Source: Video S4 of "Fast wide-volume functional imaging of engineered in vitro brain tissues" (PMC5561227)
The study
The authors grow primary neurons from embryonic (E18) rat brain in 3D alginate hydrogels, and build a wide-field microscope with a tunable lens to record calcium signals from many cells throughout a volume.

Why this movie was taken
It illustrates the fast-scanning mode (the "t-stack"). The neurons express the calcium sensor GCaMP6s (grey, brighter when calcium rises); the paper says its signal is mainly in the cell soma. The focus sweeps back and forth through the sample during each camera exposure, so each frame is a single projection of the scanned depth, and cells at different depths appear together. The paper gives a typical volume of about 800 × 800 × 300 µm and acquisition at 65 Hz. Single panel; the printed clock runs from 0.00 to 110.88 s. A scale bar is drawn without a readable value. The culture is probably cortical, at 24 days in vitro and untreated, as in the matching figure, but the movie's caption does not say so.

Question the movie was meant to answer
Can the calcium signals of individual neurons throughout the scanned volume be followed over time, and how do they vary between cells and over time?

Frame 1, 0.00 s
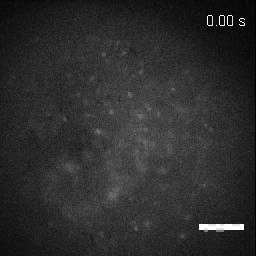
The neurons here came from embryonic rat brain and have regrown axons, dendrites and synapses within a soft alginate gel, so their cell bodies lie at many depths rather than in one sheet. When such a neuron fires, voltage-gated calcium channels open and calcium enters the soma, with NMDA receptors adding more during synaptic drive. GCaMP6s binds that calcium and brightens; in other neuronal preparations it rises over roughly a hundred milliseconds or more and fades over a second or so as pumps and exchangers clear the ion, so each flash is a smoothed record of spikes or bursts. Young cultures without sensory input typically fire spontaneously, often in network-wide bursts carried by recurrent excitation. The recording asks whether individual cells across the depth can be followed, and whether they fire together or separately.

At the start the network looks mostly quiet: a few dozen small somata stand only slightly above a dim haze, and none is strikingly bright. The haze and broader soft patches probably combine neurites with somata blurred by the depth sweep. The visible cells may simply hold more sensor or have higher resting calcium, or be recovering from earlier firing; one frame cannot separate these. Silent neurons may be present but too dim to see.

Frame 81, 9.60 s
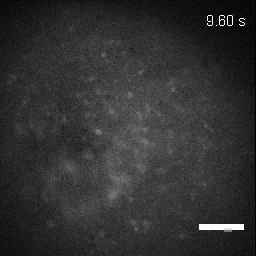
The network fires together, then repeats itself more weakly. By 1.44 s dozens of somata and the haze between them have brightened across the culture, most strongly in the soft patch low in the centre, and calcium peaks just before 2 s. Before it has cleared, a second volley lifts the signal to another peak near 3.8 s, and a third, much smaller one follows near 6.7 s; the culture is back near its starting level by about 9 s. Probably recurrent glutamatergic excitation recruits most cells at once, then synaptic depression, inhibition and spike-activated potassium currents end each volley, and incomplete recovery keeps the next one smaller. Disinhibited cortical cultures also fire in trains of shared events whose later members are weaker, and a model of them stops each train through built-up adaptation (PMC3795681).

The volleys do not load every cell alike. In the second, the central patch stays below its first peak, while several small somata above it become as bright or brighter than before, which a lamp fluctuation would not explain. The soma left of centre, already clear at rest, brightens by more than half in the first volley, so it joins the burst and is not merely full of sensor.

At 9.60 s the central patch and haze are rising again, but one frame cannot show how far this will go.

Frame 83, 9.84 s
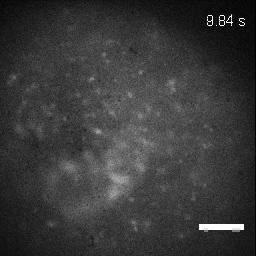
The network is starting another large burst: within 0.24 s calcium rises in the central patch, the soft patch to its left, the haze, and separate somata near the left edge, above centre and at upper right. The slight brightening at 9.60 s was the foot of this widespread event.

Distant cells join within a fraction of a second. If the field is near the typical 800 µm, that suits axonal conduction and fast synapses, whereas glial calcium waves in other preparations travel only tens of micrometres per second. Probably synapses had recovered from depression and potassium currents had waned in the roughly three seconds since the last small volley, so that chance firing could ignite recurrent excitation again.

Recruitment is uneven: the soma left of centre already stands out more from its surroundings, whereas several others that were already visible, including one near the upper centre and one near the top, gain little beyond the rising haze. They may be firing little, lagging, or reporting mostly baseline sensor. The patch's early brightening does not prove that it leads, since its pooled signal is easier to detect.

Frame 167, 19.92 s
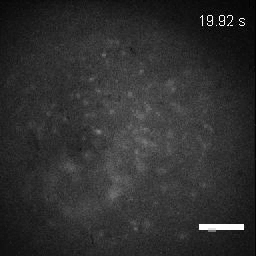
The network finishes its second large burst and fires a third. Calcium peaks near 10.3 s, then falls with a small extra volley near 12.5 s and a barely detectable one near 14.6 s, and rests by about 16 s. The next burst starts just before 17 s, peaks near 17.5 s at about half the size of the first two, and is already fading in the central patch at 18.24 s. Large bursts near 1.7, 10.3 and 17.5 s suggest a slow recovery of synapses and excitability setting the pace, though three events cannot establish a rhythm. As after the first burst, the weak follow-up volleys suggest that the network can re-ignite before it has fully recovered.

Cells again follow different courses. By 11.52 s the central patch and left-edge somata have dimmed strongly, while the upper-centre soma, which gained little at 9.84 s, has risen well above that level and is still bright. It peaks only a few tenths of a second after the patch but fades more slowly, and it also outlasts the patch at 18.24 s. That suggests longer firing or slower calcium handling rather than much later recruitment. The soma left of centre falls back to rest by 16.56 s and brightens again with the third burst.

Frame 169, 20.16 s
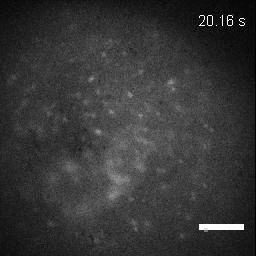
The network fires again just as calcium from the third event has nearly cleared. Within 0.24 s calcium rises in the central patch, the soft patch to its left, somata near the left edge and the pair at upper right, largely the same places that rose early at 9.84 s. This suggests that similar cells or pathways are recruited early each time, although these may just be where the signal is easiest to detect.

This rise begins only about two seconds after the third event peaked at 17.5 s, so the spacing of seven to nine seconds between the earlier large bursts does not hold. Probably the third event, about half-sized, left synapses only partly depressed, so a few coincident spikes could restart recurrent excitation.

The response is again uneven, but not as before. The upper-centre soma, slow to stand out at 9.84 s, now brightens strongly at once, whereas the soma left of centre gains less and one near the top brightens only with the haze around it. The order of recruitment is therefore not fixed from burst to burst. Small spots also look crisper, which may be partly video compression, so the broad patches are better evidence.

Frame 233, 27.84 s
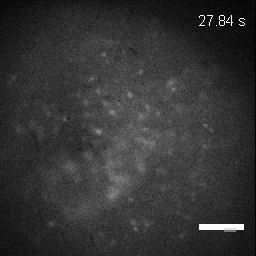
The network now bursts every three to four seconds, with large and smaller events mixed. The fourth rise grows into a full-sized burst that peaks near 20.6 s, as large as those at 1.7 and 10.3 s, and more small somata stand out above the central patch at 21.60 s as it fades. Calcium reaches a low by 24.00 s, a half-sized burst peaks near 24.7 s and is clearing at 25.44 s, and by 27.84 s calcium is rising once more in the central patch, the patch to its left and the upper-right pair. A full burst only three seconds after the third shows that a short rest does not always mean a weak event. Probably the smaller bursts deplete fewer vesicles and activate less potassium current, so they leave the network readier to fire again.

The 24.7 s event is back near rest in under two seconds, which suggests a brief volley, with little continued firing to prolong the calcium signal.

Cells fade at different rates. At 25.44 s the soma left of centre is still strikingly bright although the central patch has lost most of its rise; both had risen together near 24.7 s. At 27.84 s, early in the next rise, the patch is already brighter and that soma weaker. These differences reflect slower decay and the phase sampled, so they are not evidence that the soma joins some bursts and the patch others.

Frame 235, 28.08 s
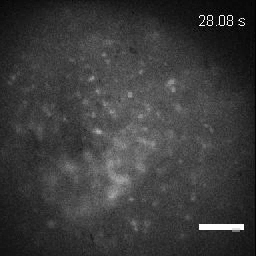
The network is still climbing into its burst, so 27.84 s was the rising phase. Over 0.24 s calcium rises further in the central patch, the patch to its left, the haze, the left-edge somata and the upper-right pair. The same places rose early at 9.84 and 20.16 s, which again suggests repeated early recruitment of similar cells or pathways. The rise is spread over more than one frame, probably because cells keep firing several spikes each while GCaMP6s, a slow sensor, is still binding calcium.

More cells also become distinct, including small somata above the patch and one at lower right, perhaps as recurrent excitation brings them to threshold. Others, such as a soma near the top and those at the right edge, brighten little beyond the haze around them.

The soma left of centre brightens as much as the central patch does, so its weaker signal at 27.84 s simply reflected the early phase of the burst.

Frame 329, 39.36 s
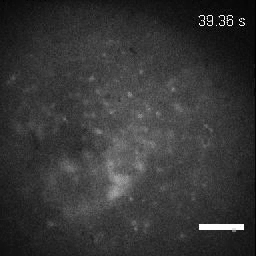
The network fires a double burst, rests and then fires again. Calcium peaks near 28.3 s, dips at 29.3 s, and a second volley lifts it to another peak at 30.0 s before it falls across the culture by 31.68 s. The two volleys weight cells differently: at 30.00 s the central patch stays below its first peak, while the upper-centre soma exceeds its own, so that cell was driven again rather than merely slow.

From about 32.5 to 39 s no shared burst occurs, the longest rest so far. Probably the double burst depressed synapses and engaged slow potassium currents more deeply, so recovery took longer. The quiet is not complete: near 36.5 s the upper member of the upper-right pair brightens briefly while its neighbour and the rest of the culture barely change. That cell was probably firing alone, which shows that single neurons can be active without igniting the network.

By 39.36 s the central patch, the patch to its left and the haze have brightened again. The lower central patch already exceeds its 28.08 s level, yet many small somata above it, and the upper member of the upper-right pair, remain weaker. This could be an early phase, before these cells brighten, or a burst that recruits the patch more strongly; the next frames should help separate these.

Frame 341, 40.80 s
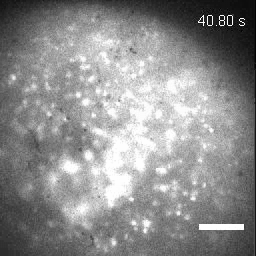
The network erupts into by far its largest burst yet, with a culture-wide rise nearly six times that of the earlier ones even though the display clips the brightest cells. The event at 39.36 s was therefore the early phase of a general burst, not one confined to the central patch. The central patch, the patch to its left and the small somata above it, including the upper-centre soma, all surge by 39.60 s. The upper-right pair, the somata at lower right and near the bottom, and those near the edges climb more gradually, completing most of their rise by about 40.1 s. This may be outward spread of excitation from an early core, but saturation makes the brightest places seem to finish sooner. Growth slows after about 40.3 s.

Many somata indistinct in earlier bursts now stand out, so those cells were present but weakly active. Probably the long rest refilled vesicle pools and let potassium currents decay, so recurrent excitation, with NMDA receptors prolonging it, drives sustained spiking in more cells. Transiently weak inhibition could do the same. The second-long climb probably combines continued firing with GCaMP6s's slow summation; blurred light from active neighbours also inflates the haze.

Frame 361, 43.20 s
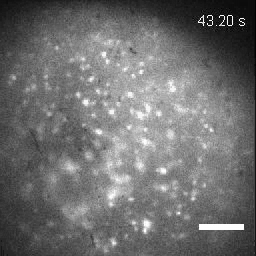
The network is ending its largest burst. Calcium stays near its maximum through 41.28 s, eases by 41.76 s, then falls fastest from about 42.0 s, when the haze and central patch drop together. The plateau probably means neurons kept firing for about a second after the climb, with calcium entry balancing clearance. Then vesicle depletion, inhibition and slow potassium currents probably stopped the recurrent drive, leaving pumps and exchangers to clear the ion.

Calcium does not clear evenly. By 43.20 s the central patch has broken into separate lumps and the patch to its left is weak, yet many small somata above and to the lower right remain bright. This repeats the late-cell pattern of earlier bursts. These cells may fire longer or clear calcium more slowly; the patch and haze may include thin neurites, which generally clear calcium faster than somata. Display saturation, however, could hide early decline in the brightest cells. The lumps suggest that the patch pools several cells or clusters, not one large source.

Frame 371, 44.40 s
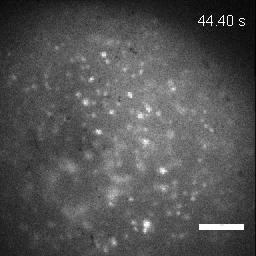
Recurrent firing has largely stopped and the network is clearing the calcium from its largest burst. The haze and the central patch fade steadily from 43.20 to 44.40 s with no new flare, so no second volley is evident. The fall is gradual, as expected while pumps, exchangers and perhaps mitochondria work through a large calcium load and GCaMP6s slowly releases its ion.

Cells now separate by how long they hold their signal. Many small somata across the upper half and the upper-right pair, especially its upper member, fade markedly, yet a scattered minority stay bright: one near the top, the upper-centre soma, the one left of centre, one lower right and one near the bottom. Since dimming and persistent cells lie close together, a local lighting change is unlikely. The persistent cells may still be firing, or hold more calcium or more sensor, which itself buffers calcium and slows its decay. Earlier display saturation could also have hidden the start of their decline.

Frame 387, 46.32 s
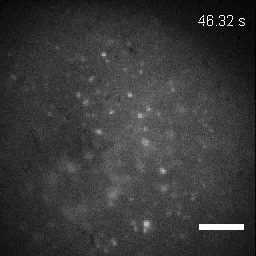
The network stays silent after its largest burst and its cells keep clearing calcium. From 44.40 to 46.32 s the haze, the central patch and nearly all somata dim smoothly, with no lasting rebrightening anywhere. Synapses are probably still depressed and slow potassium currents still active, so chance spikes fail to reignite recurrent excitation.

The bright minority now splits. Two neighbouring somata on the upper left lose much of their signal and the upper-right pair almost merges into the haze, whereas the cell near the top, the upper-centre soma, the one left of centre, the lower-right one and the one near the bottom dim but stay distinct. Because these holdouts also decline without visible steps, strong continued firing now looks less likely than slow calcium clearance, a larger load or more sensor, although sparse spiking could be hidden by GCaMP6s's slow decay. Some of their remaining contrast may be baseline signal, since several were visible between earlier bursts.

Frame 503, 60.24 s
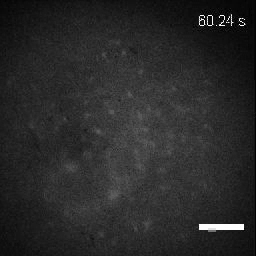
The network stays quiet for about 14 s, its longest rest so far, while its cells clear the last of the large calcium load. The haze and most somata dim fastest before about 51 s, then settle at a low level near 53-57 s with no shared burst. This again fits a larger burst leaving deeper synaptic depression and longer-lasting potassium currents, probably including sodium- or calcium-activated ones.

The holdout cells also recover: the lower-right soma nearly vanishes by 53 s and the one near the bottom fades more slowly. Most of their contrast at 46.32 s was therefore lingering burst calcium rather than baseline.

Calcium signals do not merely return to rest but sink below it. By 53-57 s the culture is dimmer than in the quiet seconds before the burst, and the upper-centre soma, the one left of centre and the upper-right pair lose more than the haze around them. Probably their earlier resting signal included calcium from ongoing sparse spikes, which an after-hyperpolarization now suppresses; sodium pumps driven by the sodium load could add to it, as activity-dependent pump changes slow rhythmic bursting in mouse spinal cord (PMC5296784). Bleaching could explain part of the general loss.

From about 58 s the soma left of centre and the upper-centre soma begin to regain a little contrast, as if excitability were slowly returning, though the change is small.

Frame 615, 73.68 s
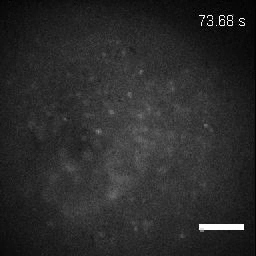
The network slowly regains activity, first in single cells and then in a weak shared event. Near 66.8 s the upper member of the upper-right pair brightens within about a quarter of a second and fades over roughly a second, while its neighbour and nearly all other cells stay flat. Such a solitary transient is best explained by one neuron spiking without recruiting the rest.

Near 71.8 s calcium then rises modestly in many places at once: both members of the upper-right pair, the soma left of centre, the upper-centre soma, somata on the upper left and, faintly, the patches. It is back down by about 73.4 s. At roughly a fifth the size of the early bursts, this is the first clear shared event after about 23 s without one, so enough neurons now fire together to excite others, but too few to ignite full recurrent excitation.

Meanwhile the soma left of centre, whose signal had sunk below its earlier resting level, climbs back toward it. That gradual return suggests that slow potassium or pump currents are waning and sparse spiking is resuming. Earlier rests of only a few seconds sufficed for a new burst, so these slower brakes, rather than vesicle refilling alone, probably set this long silence.

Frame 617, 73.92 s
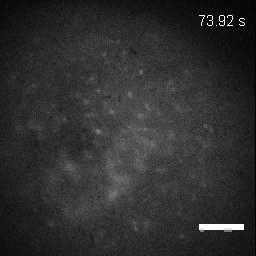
The network is starting a new burst about two seconds after the weak shared event near 71.8 s. Within 0.24 s the central patch, the patch to its left and the haze between them brighten, continuing a climb that began around 73.5 s, and a few small somata on the upper left become distinct. The patches are also where calcium rose early in previous bursts, so this looks like the foot of a shared event rather than separate cells spiking. Probably enough neurons have fired together to restart recurrent excitation, now that synapses have recovered and slow potassium currents have waned. The next frames must show how far it grows.

The soma left of centre, the upper-centre soma and those near the top brighten only with the haze around them, so they have not yet clearly joined; they have also been slower than the patches in earlier bursts.

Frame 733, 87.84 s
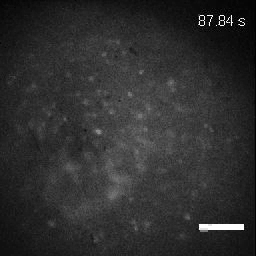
The network completes the rise at 73.92 s as a shared burst and then keeps firing, in small events a few seconds apart. Calcium peaks across the culture near 74.4 s, at almost half the size of the early bursts, and again near 80.2, 82.3, 85.0 and 87.4 s; 87.84 s catches the last of these already fading. The network has therefore changed its mode: before the largest burst it fired stronger bursts with longer rests, now weaker ones that follow each other closely. Probably each event recruits fewer spikes, so it depletes synapses little and recovery is quick, while residual inhibition or potassium currents still keep recurrent excitation from running to full strength. Cortical cultures can show variably sized bursts and large shifts in burst rate within one recording (PMC1420316).

Individual cells vary more than the culture as a whole. Near 76.3 s the upper member of the upper-right pair flares strongly while the field barely rises, apart from a slight gain in the central patch, so this is mostly that cell's own firing. A soma near the lower right stays dim through the events from 74 to 85 s and then brightens sharply with the 87.4 s burst, so it joins only some events. Different local synaptic drive or intrinsic excitability probably sets who takes part.

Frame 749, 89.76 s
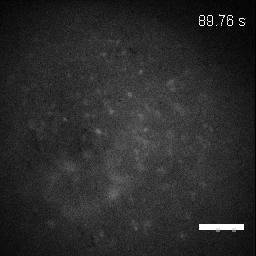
The network is letting the 87.4 s burst die away. From 87.84 to 89.28 s the central patch and haze dim, and several small somata on the left and above the patch sink toward background; calcium is back at its resting level by about 89.5 s. Probably the burst involved few spikes per cell, so pumps and exchangers had only a small calcium load to clear, and the signal faded within a second or two, much faster than after the largest burst.

The soma near the lower right declines steadily but lags behind the culture, and is almost lost by 89.76 s. This graded decline, following its abrupt rise, is that of a real calcium transient in a cell that fired more or clears calcium more slowly. The upper-right pair also fades, whereas the upper-centre soma and a neighbour below it change less, and the soma left of centre dims but stays prominent.

By 89.76 s the upper member of the upper-right pair and, slightly, the central patch have begun to rise again, which may be that cell alone or the foot of another shared event.

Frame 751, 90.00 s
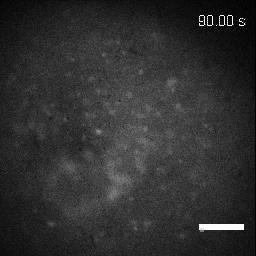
The network is starting a new shared event, just after the last one faded. Within 0.24 s calcium rises in the central patch, especially its lower part and the two arms above it, in the patch to its left and in the haze. The upper member of the upper-right pair, a soma below that pair and one near the lower left also brighten. These separated sites include the usual early recruits, which suggests fast synaptic spread rather than one active cell. Probably the preceding burst left synapses only lightly depressed, so a few coincident spikes could restart recurrent excitation.

The upper member of the upper-right pair had begun to brighten by 89.76 s, a step ahead of most of the culture. Since that cell also fires alone at times, this may be coincidence rather than leadership.

The soma left of centre already joins clearly, while the upper-centre soma and its lower neighbour look softer and gain nothing beyond the haze. They may be lagging again, but compression smears small cells here, so their apparent dimming is not evidence of falling calcium.

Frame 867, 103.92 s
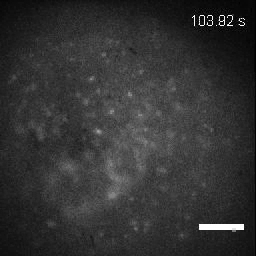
The network carries the event at 90.00 s to a full shared burst and then fires repeatedly. Calcium peaks near 90.3 s, at about two-thirds the size of the early bursts, and returns to rest by about 92.5 s. Further shared events peak near 93.4, 95.3, 98.4, 100.8 and 103.7 s, roughly every two to three seconds, with the one at 95.3 s very weak and the last nearly as large as that at 90.3 s. Each fades within about two seconds. Probably small events deplete little transmitter, so the network is soon ready again; the uneven sizes suggest that chance firing and incomplete recovery decide how many cells each event recruits.

The same broad field takes part in the large events, but individual cells change. At 103.92 s, just past the peak, the central patch, the patch to its left, the left-edge cells, the upper-left somata, the upper-centre soma and the soma left of centre are all bright. The upper member of the upper-right pair, prominent at 90.3 and 98.4 s, responds only weakly, and the soma near the lower right, which fired strongly in the 90.3 s event, stays dim in the next four and joins the last one only faintly. A shared brightness change cannot explain these opposite shifts; shifting synaptic drive or local recovery probably can.

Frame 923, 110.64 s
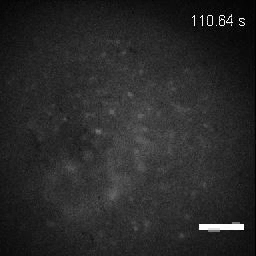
The network lets the 103.7 s burst die within a second or two. Calcium has dropped sharply by 105.12 s in the central patch, the patch to its left, the left-edge cells and the upper-left somata, and is near rest by 106 s. That supports the reading that 103.92 s was just past the peak. Central cells lose the most signal and those toward either edge the least, in about the same proportion as they gained it, and the earlier bursts have the same spread; the event was thus culture-wide and not confined to one side.

A weak but shared event follows near 108.2 s: calcium rises slightly in the central patch, the patch to its left and several scattered somata, and falls again by about 110 s. At about a fifth the size of the early bursts, it probably recruited too few cells to sustain recurrent excitation. The soma near the lower right responds out of proportion, more strongly than in the larger 103.7 s burst, whereas the upper-centre soma hardly changes. Cell participation therefore does not simply scale with the size of the event.

The soma left of centre, the upper-centre soma and its lower neighbour stay visible throughout, dimmer than at 103.92 s, probably because resting sensor signal adds to their transients. Individual somata can thus be followed across bursts, though the projection hides their depth and blends crowded cells.

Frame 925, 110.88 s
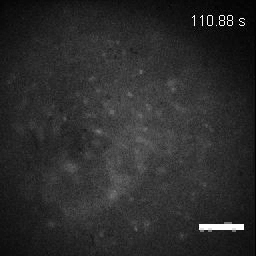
The network is starting another shared event as the recording ends. Over 0.24 s calcium rises in the central patch, the patch to its left, the left-edge cells and both members of the upper-right pair, and a soma right of the upper centre becomes distinct. Several of these are usual early recruits, so coincident spikes have probably restarted recurrent excitation after the weak event near 108 s left synapses only lightly depressed.

The upper-centre soma, the soma left of centre and one near the top do not yet stand out more from their surroundings, so these cells have not clearly joined. No later frame can show how large the event becomes; the comparable first rises at 73.92 and 90.00 s each grew into shared bursts smaller than the early ones.

Across the movie, many somata can be followed through shared bursts that vary in size, spacing and membership, with occasional single-cell transients between them, probably because synapses and excitability recover unevenly.

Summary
Rat neurons regrown in a 3D gel probably excite one another through recurrent glutamatergic synapses, so a few coincident spikes can ignite a shared burst. Calcium enters firing cells and GCaMP6s reports it; synaptic depression, inhibition and slow potassium currents probably end each burst, while pumps and exchangers clear the ion.

Four large bursts peak near 1.7, 10.3, 20.6 and 28.3 s, with half-sized ones near 17.5 and 24.7 s; several have weaker follow-up volleys (3.8, 6.7, 12.5 and 30.0 s). No shared burst occurs from about 32.5 to 39 s. The largest burst begins by 39.36 s, is near its maximum around 40.3-41.8 s, rises nearly six times as far as the others, and falls fastest from about 42 s. By 53-57 s calcium signals lie below their earlier resting level. The first clear shared event after that, a weak one, comes near 71.8 s. Then the culture fires small to medium bursts every two to six seconds (near 74.4, 80.2, 82.3, 85.0, 87.4, 90.3, 93.4, 95.3, 98.4, 100.8, 103.7 and 108.2 s), and another is rising when the recording ends.

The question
Partly. Many somata can be recognised in the same places from 0.00 to 110.88 s without drift, including the soma left of centre and the upper-centre soma, so individual signals can be followed over time. Shared bursts dominate, but cells differ. The upper member of the upper-right pair brightens almost alone near 36.5, 66.8 and 76.3 s, yet responds weakly in the 103.7 s burst. A soma near the lower right joins some events, such as 87.4 and 90.3 s, and skips others. The projection hides depth, so the movie cannot show that cells throughout the volume are resolved. Dim or crowded cells blend into haze, and saturation and compression limit amplitudes. Spikes themselves are not resolved.

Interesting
1. Many small somata trail the central patch by about 0.2 s over a whole transient, consistently from burst to burst, yet begin to rise less than 0.1 s after it. Most of the lag is therefore slower fading, from longer firing or slower calcium or sensor handling, rather than late recruitment. The lag is fairly secure, its cause is not. Full-rate recordings plus patch or voltage recording would separate these.

2. After the largest burst, calcium signals undershoot, shared firing stops for over 20 s, and the network returns in a mode of smaller, closer bursts. Slow potassium or sodium-pump currents could silence sparse spiking and then limit burst size. Confidence is low, with one such burst and possible bleaching. Long recordings, potassium-channel blockers or partial pump block, and stimulation at varied delays could test this.

3. The large bursts have a similar spatial spread, but individual membership changes, and participation does not simply follow event size: the lower-right soma responds more strongly at 108.2 s than in the larger 103.7 s burst. Local inhibition or uneven recovery may decide who joins. Confidence is moderate for changing membership, low for mechanism. Clustering many events, and blocking GABA-A receptors to see whether small events become global, would test it.

